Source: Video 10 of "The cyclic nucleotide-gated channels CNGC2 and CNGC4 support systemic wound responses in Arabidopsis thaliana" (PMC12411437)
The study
The authors wound a leaf or the main root of Arabidopsis plants and test, using mutants in CNGC family ion channels, whether these channels take part in long-distance wound signalling. They measure defence gene expression and image calcium in wild type and selected mutants.

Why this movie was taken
It is the root-wounding recording for the cngc4-1 mutant, to compare with wild type and other mutants. The main root is crushed with tweezers. The plant, about 2 weeks old and grown on gel medium, expresses the calcium sensor GCaMP3 throughout (green, brighter when calcium rises; colour bar from low to high calcium). Single panel, whole-plant fluorescence view on a Zeiss AxioZoom microscope. Images every 2 s; printed clock 00:00 to 03:58 (min:s); scale bar 1000 µm. The methods state that recording began 1 min before wounding; the moment of wounding in this file is not stated.

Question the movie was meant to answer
Does calcium change in the root and leaves of a cngc4-1 plant after root wounding, and if so where and when?

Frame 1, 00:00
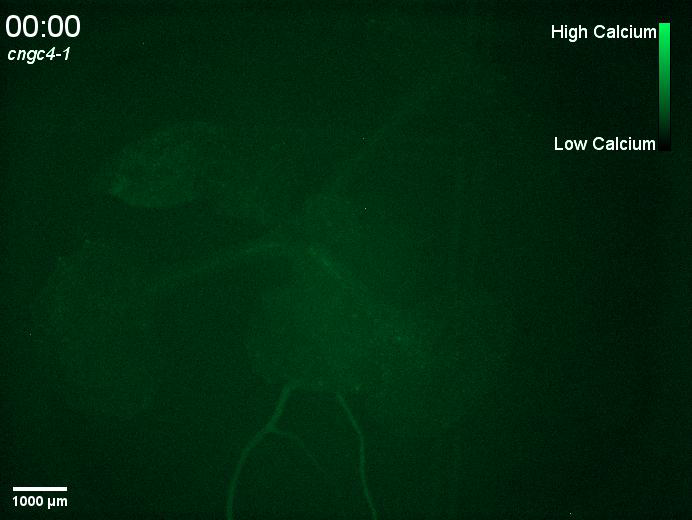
The plant is a young rosette at rest, its cells holding cytosolic calcium low by pumping the ion into the vacuole, the ER and the cell wall. GCaMP3 brightens when calcium binds its calmodulin domain, and here it is dim throughout: leaf blades barely stand out from the background, while petioles and the two roots emerging below a leaf, one with a fine branch, are only slightly brighter. Because GCaMP3 is a single-intensity sensor, those differences may reflect tissue thickness, sensor expression or focus rather than calcium, as may the small bright specks along one petiole and at a leaf tip. Nothing here indicates a wound response, as expected if recording began before crushing.

Roots and leaves are joined by continuous xylem and phloem. In wild-type Arabidopsis, damage can release glutamate and disturb xylem pressure, and calcium waves then travel through the vasculature, depending largely on glutamate receptor-like channels, and help to trigger jasmonate defences in distant leaves. CNGC4 is a plasma-membrane channel subunit known to work with CNGC2 in calcium entry during immune signalling. Crushing the main root tests whether a plant lacking normal CNGC4 can still raise calcium locally, pass the signal through the root–shoot junction and spread it into leaves.

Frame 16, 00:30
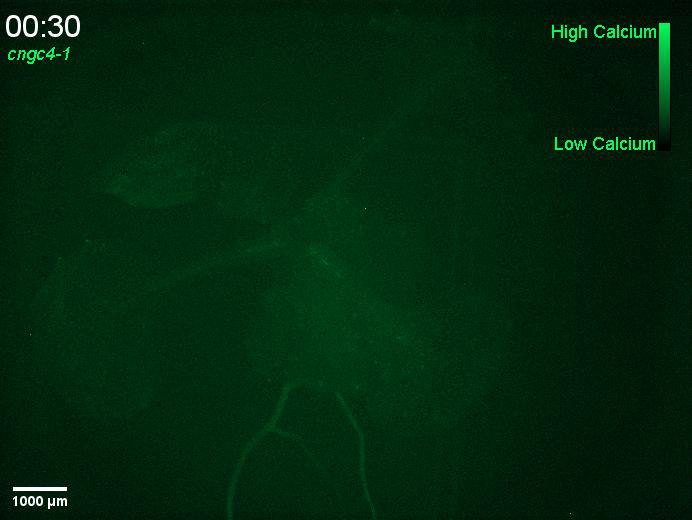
The plant stays at rest for these 30 s: GCaMP3 remains dim in roots, petioles and leaf blades, and no brightening starts in one place and spreads. The faint differences between frames in the leaf blades and petioles come and go, so they do not show a calcium rise. The roots also hold their position, with no sign of tweezers disturbing them, which fits the stated one-minute lead before wounding, though a crush beyond the visible root segments could be missed.

The bright streak along the petiole near the rosette centre persists in the same place. A wound-type calcium transient would be expected to rise, spread or decay, so this streak more likely reflects tissue structure or sensor abundance. This steady period gives a baseline for judging later changes: without normal CNGC4, the unwounded plant shows no spontaneous calcium waves here, but GCaMP3 brightness alone cannot tell whether its resting calcium level matches wild type.

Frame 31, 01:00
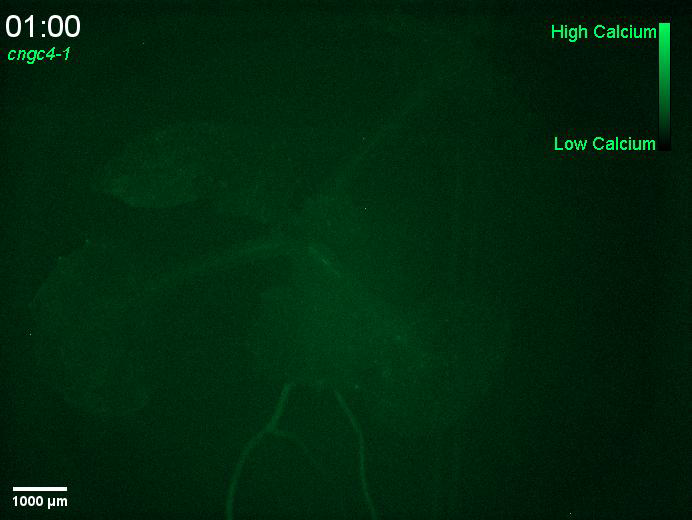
The plant is still at rest, with its cells holding cytosolic calcium steady up to the one-minute mark. GCaMP3 stays dim in both roots, the petioles and the leaf blades, and no brightening starts in the roots or moves through the rosette centre. The petiole and leaf margins look a little clearer in some frames than in others, but the differences do not build or spread, so they are not a calcium response. The petiole streak also stays in place, which supports the earlier reading that it is structural.

The roots have not shifted, so no crush is evident within view. By the stated schedule wounding should come about now, though its exact time in this file is unknown. In wild-type Arabidopsis, vascular calcium waves can travel at up to about a millimetre per second, so a response at the root–shoot junction could appear within seconds of a nearby crush. The present silence therefore probably reflects an unwounded plant, and cannot yet be attributed to loss of CNGC4.

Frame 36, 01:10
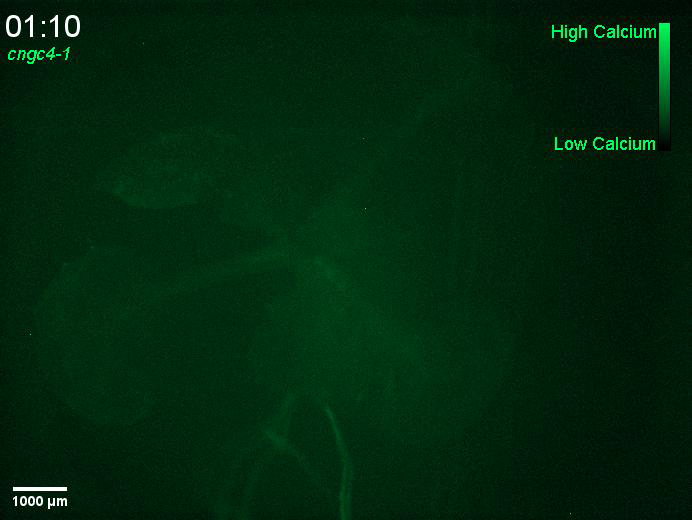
The plant is now being mechanically disturbed, probably by the tweezers reaching the main root, and one root may be starting a calcium response. From about 01:04 the unbranched root is pulled sideways and bends, its lower visible part ending roughly half a millimetre from where it began. GCaMP3 brightens along it over the same seconds, with a small bright point at the bend. Crushing or bending can stretch membranes and break cells, letting calcium into the cytosol from the cell wall and internal stores. If this rise is real, such entry does not require normal CNGC4.

The evidence is weak, because the branched root blurs and fades as the plant shifts, so focus could explain some or all of the brightening. The crush site itself is not clearly visible, and no direction of spread can be read. The rosette centre, petioles and leaf blades show no calcium rise, so no signal has visibly passed into the shoot.

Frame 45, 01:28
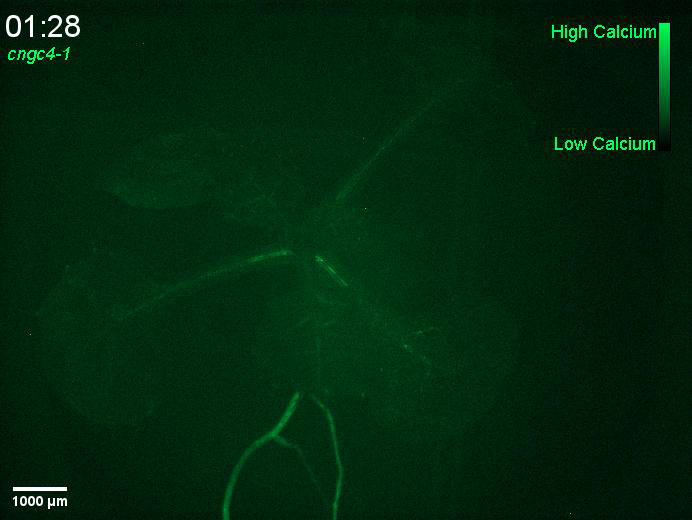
The cngc4-1 plant is now sending a calcium signal from root to shoot. When the branched root settles back into focus at 01:12, GCaMP3 in its lowest visible part is already about twice its pre-wound level, while the stretch nearest the shoot is still at rest. That upper stretch then rises about threefold by 01:24, so the signal climbs toward the shoot. Petiole bases follow around 01:20–01:22, an upper petiole by 01:24, and by 01:28 fine veins light up in the lower leaves. The shift itself left the petioles at their pre-wound brightness until the signal arrived, so focus is an unlikely cause. Root and petiole timings fit travel at a few tenths of a millimetre per second, faster than simple diffusion.

The petiole streak marks a fixed tissue, but its cells are now responding. The signal follows the vasculature while the blade between veins stays dim. Pressure change or glutamate carried in the xylem probably opens glutamate receptor-like channels along the veins; in other work, vascular calcium waves moved at 0.1–0.5 mm/s and were explained by bulk flow of such amino acids (PMC9586480). Normal CNGC4 is therefore not essential for this spread, though its speed or strength could still differ from wild type.

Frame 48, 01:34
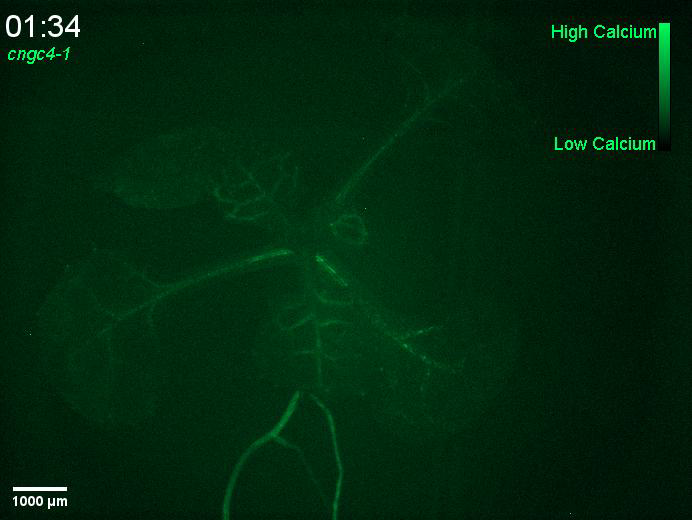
The calcium wave is now moving out of the main veins into the branch veins of several leaves at once. In the leaf above the roots, the midrib and paired side veins sharpen from 01:30. The looping network of a leaf on the other side of the rosette centre is clear by 01:32, along with a small ring that is probably the vein loop of a young leaf. Side veins of the large leaf with the long petiole follow by 01:32–01:34, and the tip branches of the most distant petiole appear last. Behind the front, GCaMP3 in the branched root has started to fall, losing roughly a fifth of its brightness in 6 s, while the unbranched root that was pulled holds steady.

Near-simultaneous entry into young and older leaves suggests the signal is shared out at the root–shoot junction. Xylem, which supplies every leaf from the root, could do this by carrying glutamate or a pressure change that activates neighbouring vein cells. The blade between veins remains dim, and one older leaf shows no clear veins. Without normal CNGC4, then, the signal still reaches minor veins, though its strength relative to wild type cannot be judged here.

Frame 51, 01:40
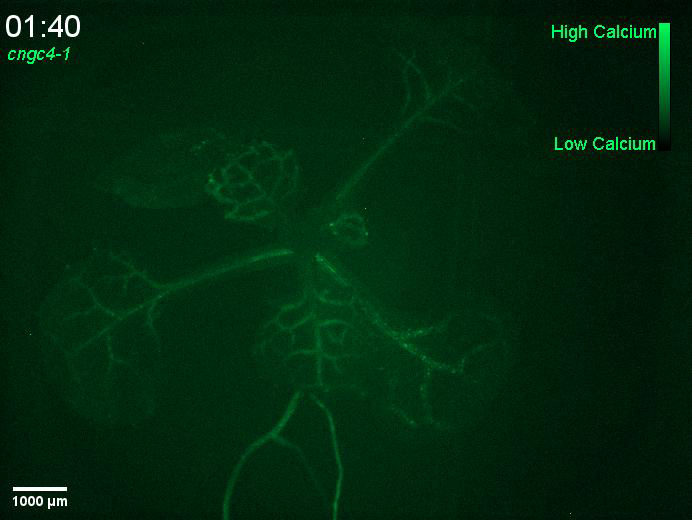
The calcium wave is now filling the finer vein networks toward the leaf edges, while the root that responded first recovers. In the leaf above the roots, side veins lengthen and join into loops. The small leaf on the other side of the rosette centre shows an almost complete mesh by 01:38, and the large leaf with the long petiole gains several side veins. In the leaf with the petiole streak, GCaMP3 moves about a millimetre further along distal veins in 6 s, roughly 0.2 mm/s, close to the earlier estimate. Its grainy signal probably comes from single cells or small groups along the vein responding unequally.

The part of the branched root nearest the shoot has already lost more than half of its rise, so pumps are probably returning calcium to the vacuole, ER and cell wall there; the petiole streak dims only slightly, and the unbranched root hardly changes. The blade between veins stays dim, so the signal remains largely vascular. The older leaf is only beginning to respond: a few bright points, probably single cells, appear on the side nearest the small mesh from 01:38, well after the veins of its neighbours.

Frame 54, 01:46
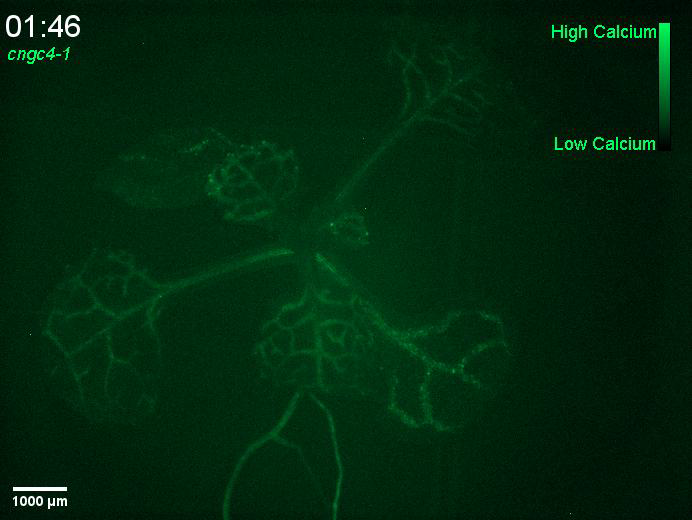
The calcium wave is now closing the outer vein loops near the leaf margins. In the leaf with the petiole streak, GCaMP3 lights the arching veins on both sides of the midrib between 01:42 and 01:46. Some marginal stretches brighten before the vein joining them to the lit branch, as if the signal enters loops from more than one end. That fits delivery through interconnected xylem better than strict cell-to-cell relay, although dim or out-of-focus stretches could mimic it. The large leaf with the long petiole also joins its side veins along the margin, and the most distant leaf gains many tip branches.

The older leaf's response grows: its first points merge into a beaded line beside the small meshed leaf, and a second, separate line starts closer to its tip at 01:44–01:46. It lies opposite the streaked leaf and, like it, has a smooth outline, so the two are probably the cotyledons. Its response is thus delayed and patchy rather than absent. Meanwhile the young leaf's ring fades, probably as pumps clear calcium. Even without normal CNGC4, the response reaches marginal veins, while most blade tissue between them stays dim.

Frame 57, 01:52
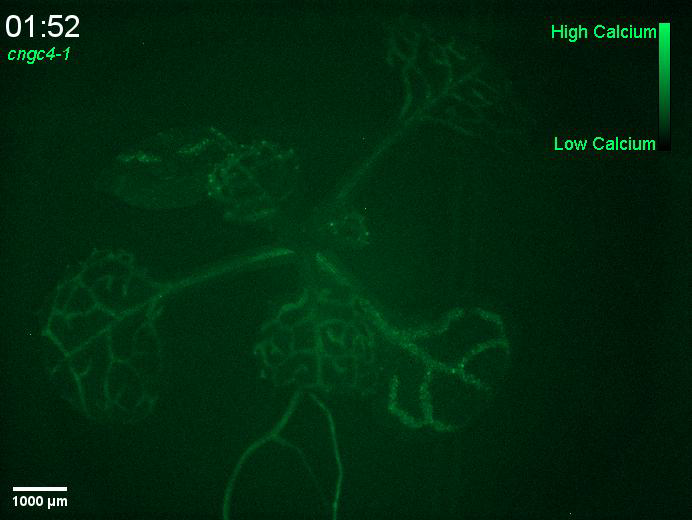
The calcium response is shifting from advancing along veins to widening around them. In the leaf with the petiole streak, GCaMP3 bands along the side and marginal veins become broader and more even, reaching roughly 0.15–0.25 mm across, and the gap in one marginal loop nearly closes. That is wider than a minor vein usually is, so cells flanking the vein, such as bundle sheath and nearby mesophyll, are probably joining in, although blur adds some width. In other work a slow calcium wave leaves the veins in this way, matching diffusion of glutamate and other amino acids out of the xylem (PMC9586480). Most of the blade between veins still stays dim.

The large leaf with the long petiole fills more loops toward its margin. The older leaf strengthens a second patch closer to its tip, separated from the first by a dim gap, again suggesting patchy vascular delivery. Meanwhile the small leaf's mesh fades, so calcium removal is overtaking entry in some early responders, and the distant leaf's petiole dims only in part. Loss of normal CNGC4 prevents neither the late spread nor this recovery.

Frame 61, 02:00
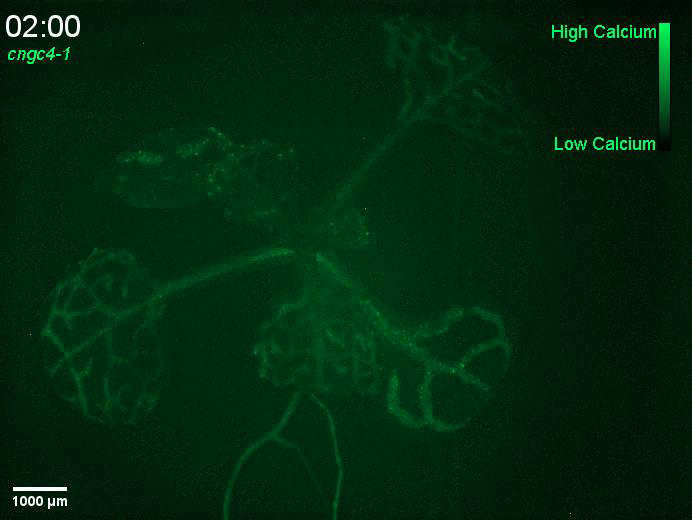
The calcium response is now out of step between organs: the youngest leaves and the branched root are recovering while the larger leaves are still recruiting cells. In the small meshed leaf GCaMP3 fades until only scattered bright points remain at 02:00, so its veins stayed raised for roughly 25 s. The young leaf's ring breaks up the same way. Pumps and exchangers have probably overtaken calcium entry there, while single cells or small groups recover late. In the leaf above the roots, the central mesh and midrib lose definition before the outer veins.

The large leaf with the long petiole still gains vein loops, the most distant leaf extends into peripheral branches, and the older leaf's patches enlarge by about a third. The streaked leaf's bands are just past their brightest. Petioles do not clear behind the front: they remain at two to three times their pre-wound level. The branched root has fallen to about one and a half times its resting signal, whereas the unbranched root, the one that was pulled, declines more slowly, perhaps because it lies closer to damaged tissue. Most blade tissue between veins is still dim.

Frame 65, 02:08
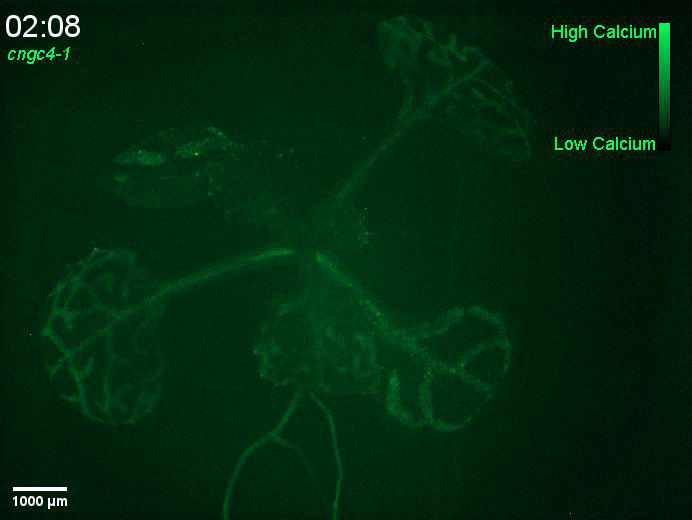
The larger leaves are now near their peak, while the leaves that responded first finish recovering. In the most distant leaf, GCaMP3 weakens in one of the first branches off the petiole but fills the tissue around that branch's tips, and the outer margin on the opposite side becomes clearer by 02:04–02:08. At the same time its midrib and upper petiole brighten again after their earlier dip, so this is not a simple pulse that clears behind its front. The large leaf with the long petiole reaches its fullest vein network. In the small meshed leaf, the remaining bright points drop out one by one, and the leaf above the roots loses more of its central network.

The older leaf lags behind: its two patches keep enlarging, a single point brightens in one from about 02:04, and a faint spot shows near its tip. The streaked leaf's bands dim slightly but keep widening slowly, by roughly 0.02 mm in 8–10 s, so cells farther from the vein are still joining as the first ones recover. That pace is about a hundred times slower than travel along the veins and fits diffusion from the vein. The roots change little.

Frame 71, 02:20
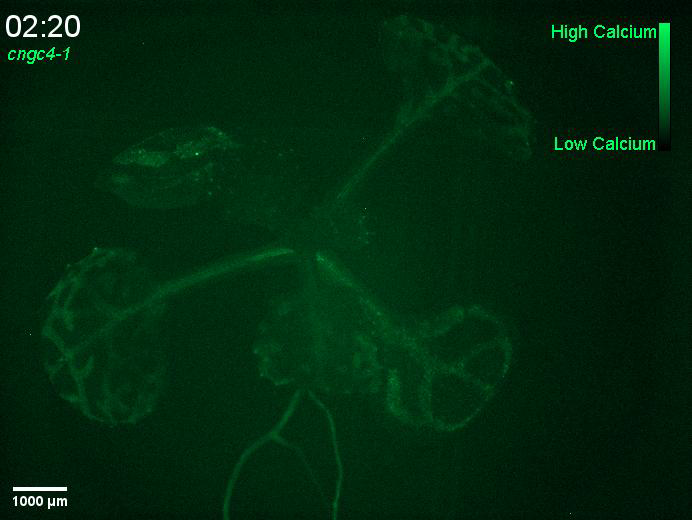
Most leaf veins are now clearing calcium, while the older leaf, which responded late, still recruits cells. In the streaked leaf, GCaMP3 fades along the midrib and side veins, and the bands lose their grain as they dim yet become broader and flatter, so the vein core is recovering before the cells beside it. The leaf with the long petiole and the leaf above the roots lose inner branches first and keep signal in their outer loops, and the small mesh is almost gone.

The older leaf's two patches fill out, their edges creeping outward at about 3 µm/s, and a faint arc strengthens on the other side of its midrib. This slow, radial growth probably reflects a stimulus diffusing through the blade from a few supply points. In the most distant leaf, the side branches begin to fade but a small point at the margin brightens from about 02:16, and the midrib and upper petiole reach about four times their pre-wound level. Petiole bases stay at about two and a half times their pre-wound level, so much of their present brightness is raised calcium; the branched root has come down to about one and a half times.

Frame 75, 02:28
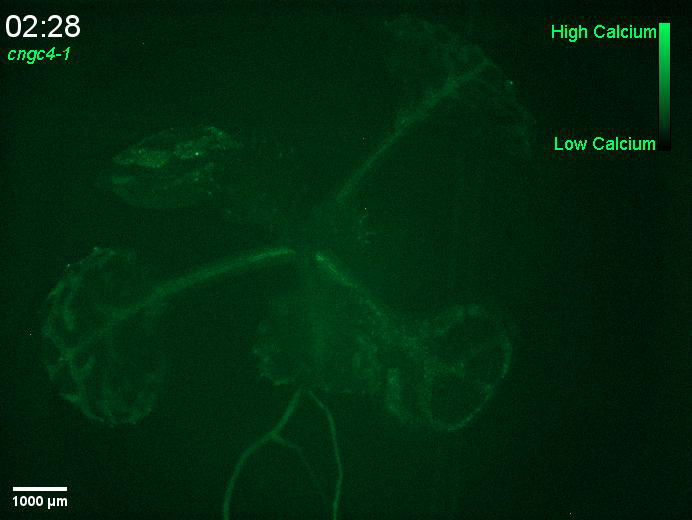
The plant's leaf blades keep returning calcium to resting levels, and the older leaf has stopped gaining area. In the streaked leaf, GCaMP3 fades steadily in the side veins that cross the blade and in the upper loop, leaving the outer margin and one broad band near the leaf base as the clearest remnants. That band lies close to the petiole, so recovery does not simply run from base to edge; its cells may have received more stimulus or be clearing calcium more slowly. The most distant leaf loses most of its branch signal, and the side veins of the leaf with the long petiole and of the one above the roots also dim.

In the older leaf's patch nearest the tip, the centre begins to dim while the border toward the midrib brightens slightly. The patch is thus a slow wave moving outward, with the first cells to respond clearing first. Petioles and the distant leaf's midrib stay at roughly two and a half to four times their pre-wound level while the blades fade. This argues against photobleaching and shows that the axial tissues hold raised calcium after the veins of the blade have largely cleared.

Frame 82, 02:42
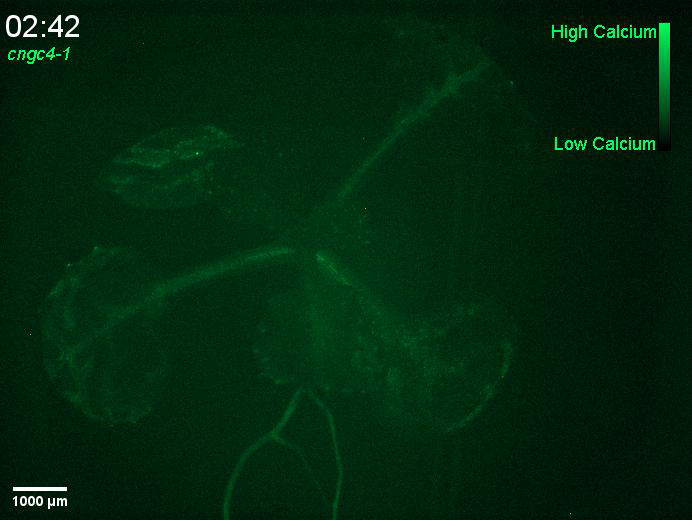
The plant's leaf blades are now clearing calcium almost everywhere, and the older leaf passes its plateau at about 02:36. GCaMP3 weakens inside that leaf's two patches, leaving brighter, beaded borders and one persistent bright point, while the faint arc across the midrib holds. The hollow patches mean that cells recover in the order they joined, behind a slow wave that has nearly stopped spreading.

In the streaked leaf, the broad band near the base fades into the blade by 02:42, so its cells were slower to recover rather than permanently damaged. The outer margin lasts longest, breaking into segments. These tissues stayed raised for close to a minute, against roughly 25 s in the small mesh, perhaps because the stimulus lingers around the outer veins or their cells pump calcium out more slowly. The leaf with the long petiole loses most of its side veins.

Petioles and midribs do not follow. They stay roughly two and a half to four times above their pre-wound level, and the leaf above the roots keeps a broad glow along its midrib. Probably these tissues have a second, more sustained calcium rise. Recovery without normal CNGC4 thus extends to late responders in the blades.

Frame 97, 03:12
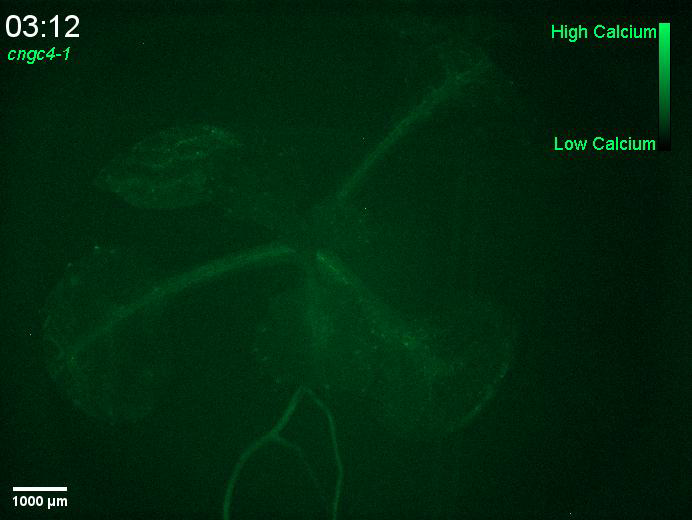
The cngc4-1 plant's leaf blades are close to resting calcium, about two minutes after the first root response, as clearance reaches the last outer veins. In the leaf with the long petiole, the marginal loops lose GCaMP3 signal steadily and are nearly gone by 03:02, leaving the petiole, midrib and a few edge points. The streaked leaf's outer margin shrinks to a faint segment, while grainy points remain along its midrib, probably a few cells recovering slowly.

The older leaf again finishes late: its bright point fades by about 03:02, and its beaded borders thin but stay visible at 03:12. Its cells are probably still pumping out calcium that entered later than elsewhere. Both roots are now within about one and a half times their pre-wound level.

No second wave leaves the roots, so the crush produced one visible pulse in the blade veins, and normal CNGC4 is not needed to end it. The petioles are different: they remain at two to four times their pre-wound level and their signal has broadened, in the long petiole from about 0.15 mm during the pulse to 0.25 mm. Cells around the vein, such as cortex, have probably joined, although some of the width may be blur.

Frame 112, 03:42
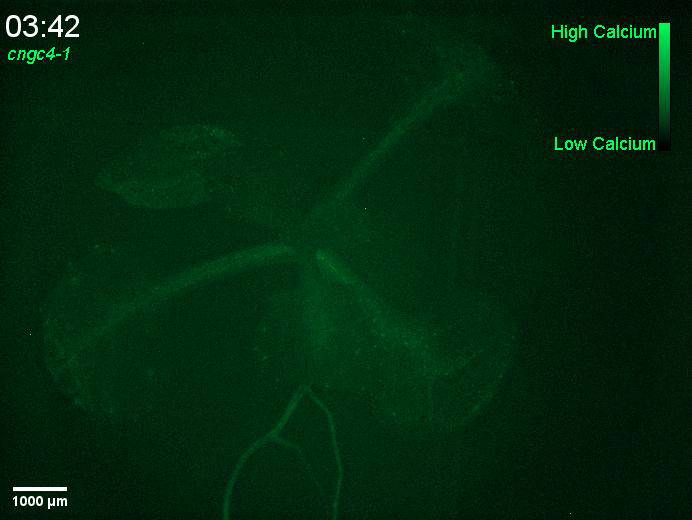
The plant's leaf blades are finishing their recovery, with the last responding cells returning calcium slowly to near resting levels. In the older leaf, the beaded borders break up and fade through about 03:36, leaving a faint, even glow along both edges and a few grainy points near one end. This leaf barely stood out before wounding, so its cells may still hold some extra calcium. In the streaked leaf, the last marginal segment fades early in the interval, and the points along its midrib thin out.

Clearance is now much slower than in the small mesh. Probably the pumps and exchangers slow as calcium nears its resting level, though a small continuing leak into late-responding cells would look similar.

The petioles, including the streak, still shine at about two to four times their pre-wound level and decline by only about a tenth or less over these 30 s, so calcium entry there probably continues after the pulse in the blades has ended. The roots are close to their pre-wound signal. No new wave starts, so in this cngc4-1 plant the blade response remains a single visible pulse followed by a lasting rise in petioles and midribs.

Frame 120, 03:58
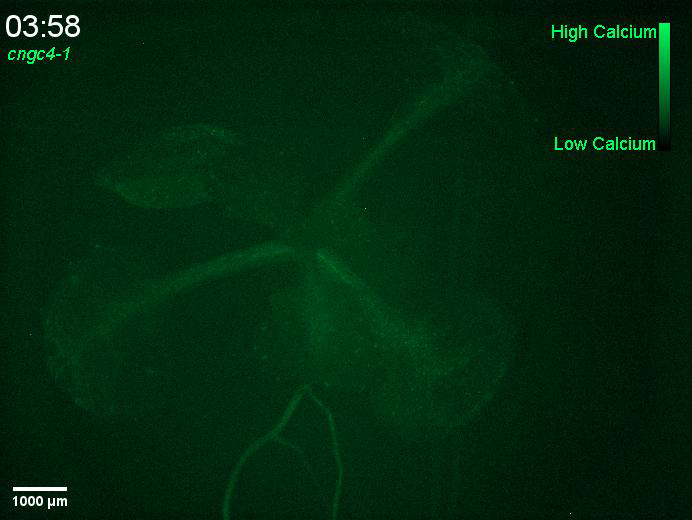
The plant's leaf blades have settled close to their resting state, with calcium entry and removal nearly balanced in most of their cells. Over these last 16 s GCaMP3 hardly changes, and small differences between frames come and go. The older leaf keeps a faint glow along both edges, and grainy points remain along the streaked leaf's midrib. The roots are near their pre-wound signal, but the petioles remain about two to four times brighter than before wounding and broader than during the pulse, so the recording ends before they recover. No second wave leaves the roots.

In this cngc4-1 plant, then, calcium rose in the root just after 01:04, reached petioles and veins within about 25 s, spread to leaf margins and largely cleared from the blades over the next two minutes, while petioles and midribs stayed raised. If the allele abolishes CNGC4 function, the channel is not essential for this long-distance signal, perhaps because glutamate receptor-like channels or other CNGCs carry the calcium. Whether its speed or size is altered needs replicated wild-type recordings.

